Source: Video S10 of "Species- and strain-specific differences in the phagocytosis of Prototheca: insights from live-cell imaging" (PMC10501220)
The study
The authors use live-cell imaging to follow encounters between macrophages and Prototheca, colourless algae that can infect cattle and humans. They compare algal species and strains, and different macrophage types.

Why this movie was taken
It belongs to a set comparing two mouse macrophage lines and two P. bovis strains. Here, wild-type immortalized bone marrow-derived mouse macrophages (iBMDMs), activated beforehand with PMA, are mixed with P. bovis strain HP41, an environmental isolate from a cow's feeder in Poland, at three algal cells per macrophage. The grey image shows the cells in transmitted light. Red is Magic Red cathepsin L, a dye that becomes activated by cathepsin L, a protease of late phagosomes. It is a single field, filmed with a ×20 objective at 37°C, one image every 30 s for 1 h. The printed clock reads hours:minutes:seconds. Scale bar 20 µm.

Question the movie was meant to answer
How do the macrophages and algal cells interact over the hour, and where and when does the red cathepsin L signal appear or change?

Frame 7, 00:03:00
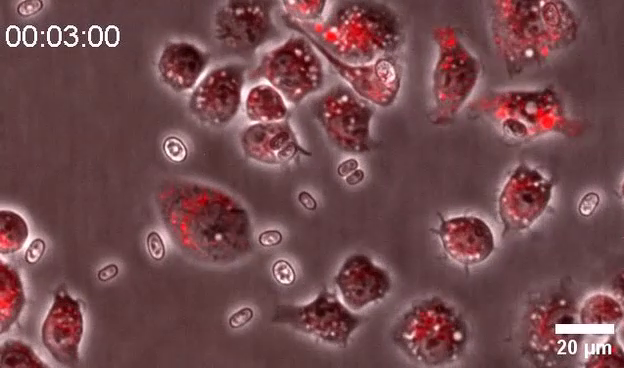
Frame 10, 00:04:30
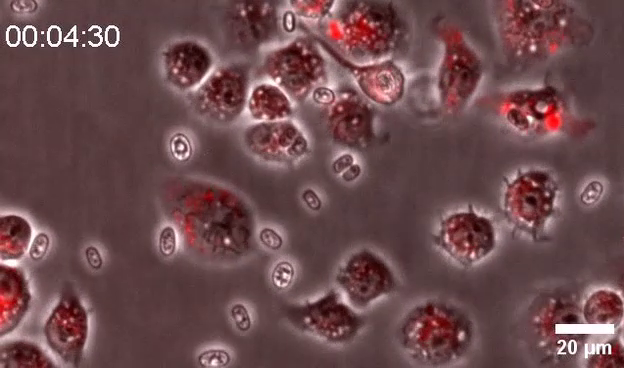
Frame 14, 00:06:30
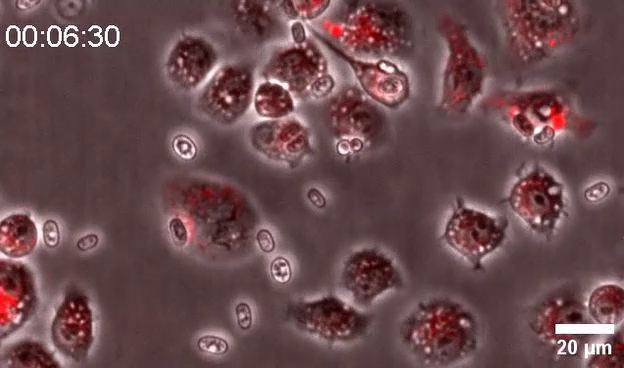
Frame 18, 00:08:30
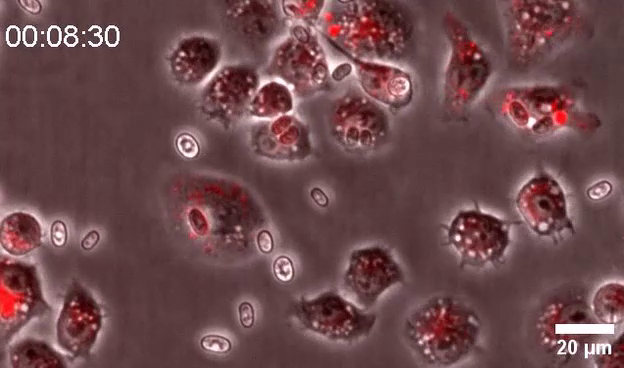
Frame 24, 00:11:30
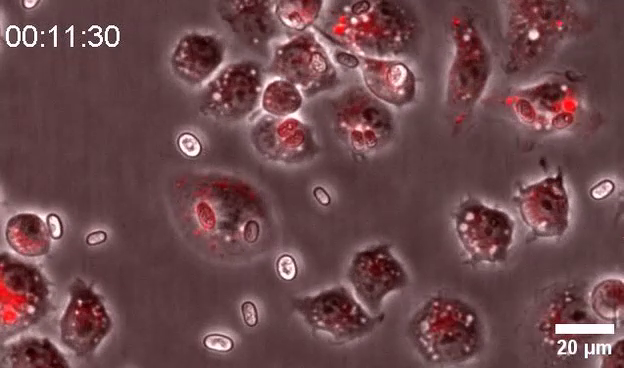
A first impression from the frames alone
Lysosome position inside one macrophage may set how fast each phagosome gains cathepsin L. Seen: this cell's cathepsin L puncta sit mostly on one side from the start. The first alga enters at the puncta-rich side and has a distinct rim by 00:08:30. The second enters at the opposite, puncta-poor side, is still bare at 00:11:30 and only weakly positive around 00:15:00-00:17:00. In the second round (00:26:00-00:32:30), the upper alga again gains signal before the lower one, although the lower one dimmed first. Inference: local lysosome supply, rather than order of entry or phagosome age, may control early maturation. Four meals in one apparent cell share the same genotype, activation and dye loading, so they act as internal controls. Against a simple rule, the lower cluster cell had few distinct puncta yet labelled both its algae strongly.

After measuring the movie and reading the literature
Nearby lysosomes did not predict phagosome brightness
In one macrophage that swallowed four algae, the alga taken in beside the red digestive organelles did redden faster and more strongly than the one taken in on the far side, but among 12 swallowed algae in the movie the amount of red nearby at entry did not predict how much red each gained.

A first reader saw a spread macrophage eat four algae and proposed that where its lysosomes sit sets how fast each phagosome gains cathepsin L signal. The pattern in this one cell is real; across the movie the rule is not supported. Nothing here moves lysosomes or marks sealing, so cause is untested.

What is seen. Red puncta lie on the upper left. The first alga enters beside them; the second enters the opposite side, with no above-threshold red around it. At equal age after dimming the first has gained two to three times more red (23 against 11 units at 2 min, 46 against 16 at 5 min). The second stays weak for over ten minutes and brightens after the cell reshapes. In the second round the upper alga overtakes the lower, which dimmed about one frame earlier.

Was the second alga delayed? It depends on the measure. At a fixed red threshold it is 1 to 2 min later; measured against its own final level it is earlier. It was not simply bare at 00:11:30: it was then about 1.5 min old and already rising. Slower and weaker is shown; a separate waiting time is not.

What speaks against local supply. In all 12 phagosomes tracked, nearby red before entry has no positive relation with later gain (rho -0.50 at 2 min, -0.13 at 5 min). The third alga, with almost no visible puncta around it, gained most of all 12; another with none ranked fourth; two in a cell packed with bright puncta were middling. Only 1 of 6 same-cell pairs, counting two in the HP40 movie, clearly fits. Five phagosomes in that movie give rho 0.40, p=0.50.

Limits. Twelve phagosomes, some sharing a cell, give about even odds at best of detecting a moderate correlation. One subset of eight leans towards the rule at 3 min (0.64, p=0.09), not at other times. The near rim half gained more in 8 of 10 (p=0.11), which overlap with puncta could produce. A weak effect survives.

Best reading (inferred). Phagosomes in one macrophage differ; algal size, remaining pool, movement and dye loss may contribute. The brighter of the four algae are roughly the larger, untested elsewhere. A notch in frames 54-95 leaves two apposed cells possible.

Literature. The source paper gives population times only; Fig. S2 was mostly unreadable. PMC9512794 already reports different rates within one macrophage, linked to movement towards lysosome-rich regions. What is left as new is one confounded pair.

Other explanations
Contributing causes are not exclusive.
1. Local lysosome supply sets early speed (reader's idea; about 15%). For: A1/A2; A2 late at fixed threshold; the puncta-facing rim half gained more in 8 of 10 phagosomes at +2 min (p=0.11). Against: no positive correlation in 12; A3 and G; the puncta axis was the most polarised of 12 tested axes in only 2 of 10 (E1, E2; A1 ranked 3rd). Near-side excess can be puncta overlapping the alga in a 2D image. A weak effect is not excluded.
2. Algal size or height (about 30% as a contributor). For: rough area before entry A3 about 68, A1 45-54, A4 about 50, A2 28-37 um2, broadly the order of brightness. Against: noisy outlines, 4 algae, not tested in the other 8.
3. Pool depletion (about 20% as a contributor). For: non-algal red falls as A1 gains. Against: A3 and A4 enter last and reach 64 and 51, above A2's 24; red also falls (51 to about 12-17) in a nearby cell I saw take up no alga, so bleaching or dye loss shares the decline.
4. Two apposed macrophages (about 10%). For: notch and seam at frames 54-95, two algae each side. Against: one outline before frame 50 and after about 97. Nuclei unreadable; not excluded.
5. Display artefact (about 5%): flicker was corrected and clipping works against A3; the overlay and its gamma are unknown.

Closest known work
PMC9512794 (opened passages; Commun Biol 2022), nearest. Same: several phagosomes in one macrophage differ in acidification and lysosome-fusion rate, and encounter with perinuclear lysosomes is the proposed reason. It measured rate against motility (Pearson 0.75-0.86; 40-42 phagosomes) and found that those ending nearer the nucleus fused faster overall; it also states that phagosomes in one cell mature at distinct rates. Different: engineered particles, pH and FRET sensors, final position rather than entry side, no Magic Red or algae. Left as new here: one confounded A1/A2 pair with entry on opposite sides.
PMC7946854 (opened passages; review): phagosomes move to the lysosome-rich perinuclear region before fusing.
PMC3584282 (abstract only): Arl8b in cargo delivery to lysosomes.

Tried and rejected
Withdrawn after rechecking: that A1 and A2 have equal lag (fixed-threshold lags differ by 1-2 min); that cell E labels slowly (it is middling); that B shows near-side excess (it does not after baseline correction, 15 against 21). Half-maximum lag is unstable for non-monotonic traces (D and F gave 0). D's trace after frame 60 is invalid because tracking stopped. S9 after about frame 80 is unusable, its red is zero; up to about half of some S9 alga pixels are red-clipped and were excluded. S8 not measured because focus shifts. Algal area after engulfment failed. Tracks are hand-placed and interpolated.

